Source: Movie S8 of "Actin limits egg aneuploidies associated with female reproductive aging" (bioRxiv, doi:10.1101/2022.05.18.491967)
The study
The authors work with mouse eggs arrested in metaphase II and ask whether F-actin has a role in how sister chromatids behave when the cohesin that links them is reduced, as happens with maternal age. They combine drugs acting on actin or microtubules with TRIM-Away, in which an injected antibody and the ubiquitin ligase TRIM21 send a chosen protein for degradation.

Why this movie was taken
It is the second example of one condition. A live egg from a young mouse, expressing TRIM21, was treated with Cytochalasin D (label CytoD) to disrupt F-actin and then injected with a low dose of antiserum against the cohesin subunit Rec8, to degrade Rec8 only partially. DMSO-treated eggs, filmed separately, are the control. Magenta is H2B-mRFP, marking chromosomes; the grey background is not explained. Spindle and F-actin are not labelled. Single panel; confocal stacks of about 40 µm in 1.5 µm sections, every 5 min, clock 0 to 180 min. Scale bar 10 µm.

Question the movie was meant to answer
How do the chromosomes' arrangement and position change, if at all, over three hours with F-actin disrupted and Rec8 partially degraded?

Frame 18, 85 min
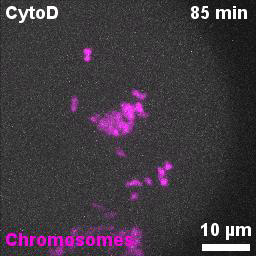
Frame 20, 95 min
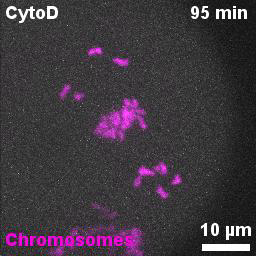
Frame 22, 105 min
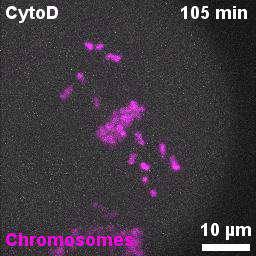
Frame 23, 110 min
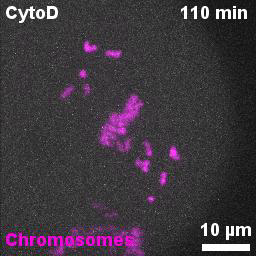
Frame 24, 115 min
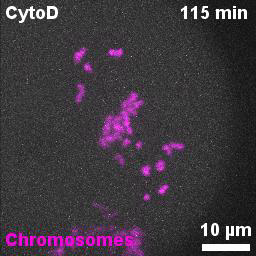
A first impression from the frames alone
One freed body stays two-lobed for about an hour, a candidate intact sister pair that went to one pole. Seen: an elongated, two-lobed piece about 3 µm long detaches from the plate's ragged end at 85 min. It is most simply tracked about 6 µm to the pole by 90 min and keeps a two-lobed or bar-like form of about 3 µm there until about 145 min, while other touching bodies repeatedly come apart. The notes stress that contacts are temporary and do not mention this exception. Known: each telocentric mouse chromosome at metaphase II has two sister chromatids joined mainly near the centromere. Inference: this may be a pair that kept its cohesin but lost bi-orientation and moved whole to one pole. If so, some scattering is misalignment of intact pairs, not loss of cohesion, and this could help explain the early imbalance between sides. A single chromatid with two bright regions is the main alternative.

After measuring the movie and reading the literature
A persistent chromosome bar, probably one large chromatid
One freed chromosome piece in one mouse egg kept a 3 µm bar shape near one spindle pole for about an hour, but eggs with the linking protein fully removed hold bars of the same size, so the movie cannot show that it was an unsplit sister pair.

The deciding test, counting kinetochores on the body, cannot be run: they are unlabelled and only a projection exists. What follows concerns one body in one egg.

At metaphase II each mouse chromosome is two sister chromatids joined near the centromere. When Rec8 is reduced, sisters should part and scatter singly. The first reader saw a freed body that stayed two-lobed near a pole for about an hour and asked whether it was a pair that never parted.

The body is real. It leaves the plate's ragged end between 85 and 90 min, a 6.2 µm step where a swap is possible, and is then followed in 12 of 12 frames to 145 min with little near enough to confuse it. Its length stays 3.06±0.22 µm. The wording needs correction: it is always a bar, but clearly two-lobed in only about 6 of 14 frames. A neighbour that looks the same is two touching bodies, which part by 105 min. No bar in five other movies was followed so long (longest 5 frames), but this body was unusually isolated.

Several measurements favour a pair. Its signal matches the two touching bodies and is about 1.8 times that of compact bodies at its pole. It lies across the direction to the plate, 57-90 degrees, and never turns end-on.

Controls show these do not require a pair. Matched for brightness, its signal is 1.37-1.57 times a compact body in 13 of 14 frames. In two fully degraded eggs, where pairs are not expected, 14 bar detections gave 1.20-2.37. Bars of at least 3 µm were 15% of isolated detections in one of those eggs, as here, but only 4% in the other. The paper's own spread shows a two-lobed chromatid with one centromere spot. In a DMSO egg one body changed from a dot to a 3-4 µm bar. A bar of similar length and width leaves the same plate end toward the opposite pole, as a separated sister would; that link is inferred, and its signal is lower, 9.4 against 12.7.

I therefore favour one large chromatid (about 60%), then an intact pair (about 20%), a stuck doublet (about 15%) or a tracking error (about 5%). The interpretation is neither shown nor excluded.

The paper calls scattered bodies single chromatids and does not discuss this one, although Fig. 2c appears to show this egg; Figs 3 and 4 do not address it. Intact chromosomes near poles are known in normal prometaphase II, and misalignment after actin loss is cited in the published version. What remains is modest: in this movie, shape and projected signal alone cannot tell a chromatid from a pair. Raw z-stacks or a centromere label would.

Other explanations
A. Intact sister pair moved whole to one pole (about 20%). FOR: signal equals the touching pair; constant length; transverse axis; persistence unmatched in 5 other movies; partial Rec8 degradation leaves some cohesin (inference). AGAINST: same sizes and signal ratios in fully degraded eggs; two-lobed single chromatid in Fig. 1g; no wider than other bars; no clear dip in 8 of 14 frames; shorter than aligned pairs spanning the plate (about 4.2-5.2 µm; different threshold, and those are stretched); possible sister leaving the other way. Not excluded. 
B. Two unrelated chromatids stuck or overlapping for an hour (about 15%). FOR: a touching pair at the same pole looks identical for 1-2 frames. AGAINST: that pair parts within about 10 min; this body did not in 12 frames while moving. 
C. Tracking swap or codec artefact (about 5%). AGAINST: isolation and smooth steps after 90 min. FOR: the 6.2 µm jump at 85-90 min and the merge at 150-160 min.

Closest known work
Nearest: PMC9858517 (opened in passages), published version of the source: same experiment; calls scattered bodies single chromatids; states that actin disruption in meiosis I leaves misaligned chromosomes that cycle through the meiosis II spindle. What is left as new: only the long bar form of one body, not its cause. 
PMC6680117 (opened in passages): in normal mouse eggs intact chromosomes with both sisters attached to one pole lie near poles in prometaphase II. Same: the state proposed for a pair. Differs: normal cohesion, labelled centromeres, earlier stage. 
PMC12618256 (opened in passages): REC8 degradation with and without Cytochalasin D in live eggs; counts single chromatids; no scattered intact pair in the passages read. 
PMC8013787, PMC8629431 (abstract openings only, not opened): background on cohesin protection.

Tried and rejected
Signal doubling as proof of a pair: about 1.8 times local compact bodies but about 1.45 times all brightness-matched ones, inside the fully degraded range. Two-peaked signal at the upper pole: mostly repeats of this body and the touching pair. Persistence as proof: weakened by its isolation. Lobe dip as classifier: touching pair 0.15-0.20, this body 0-0.17, S10 bars up to 0.15. Count to 40 chromatids: not possible in a projection. S5 body as a single-chromatid control: only for shape change. S15 pixel size is slightly different (267 px frame), so only its ratios and run length are used.

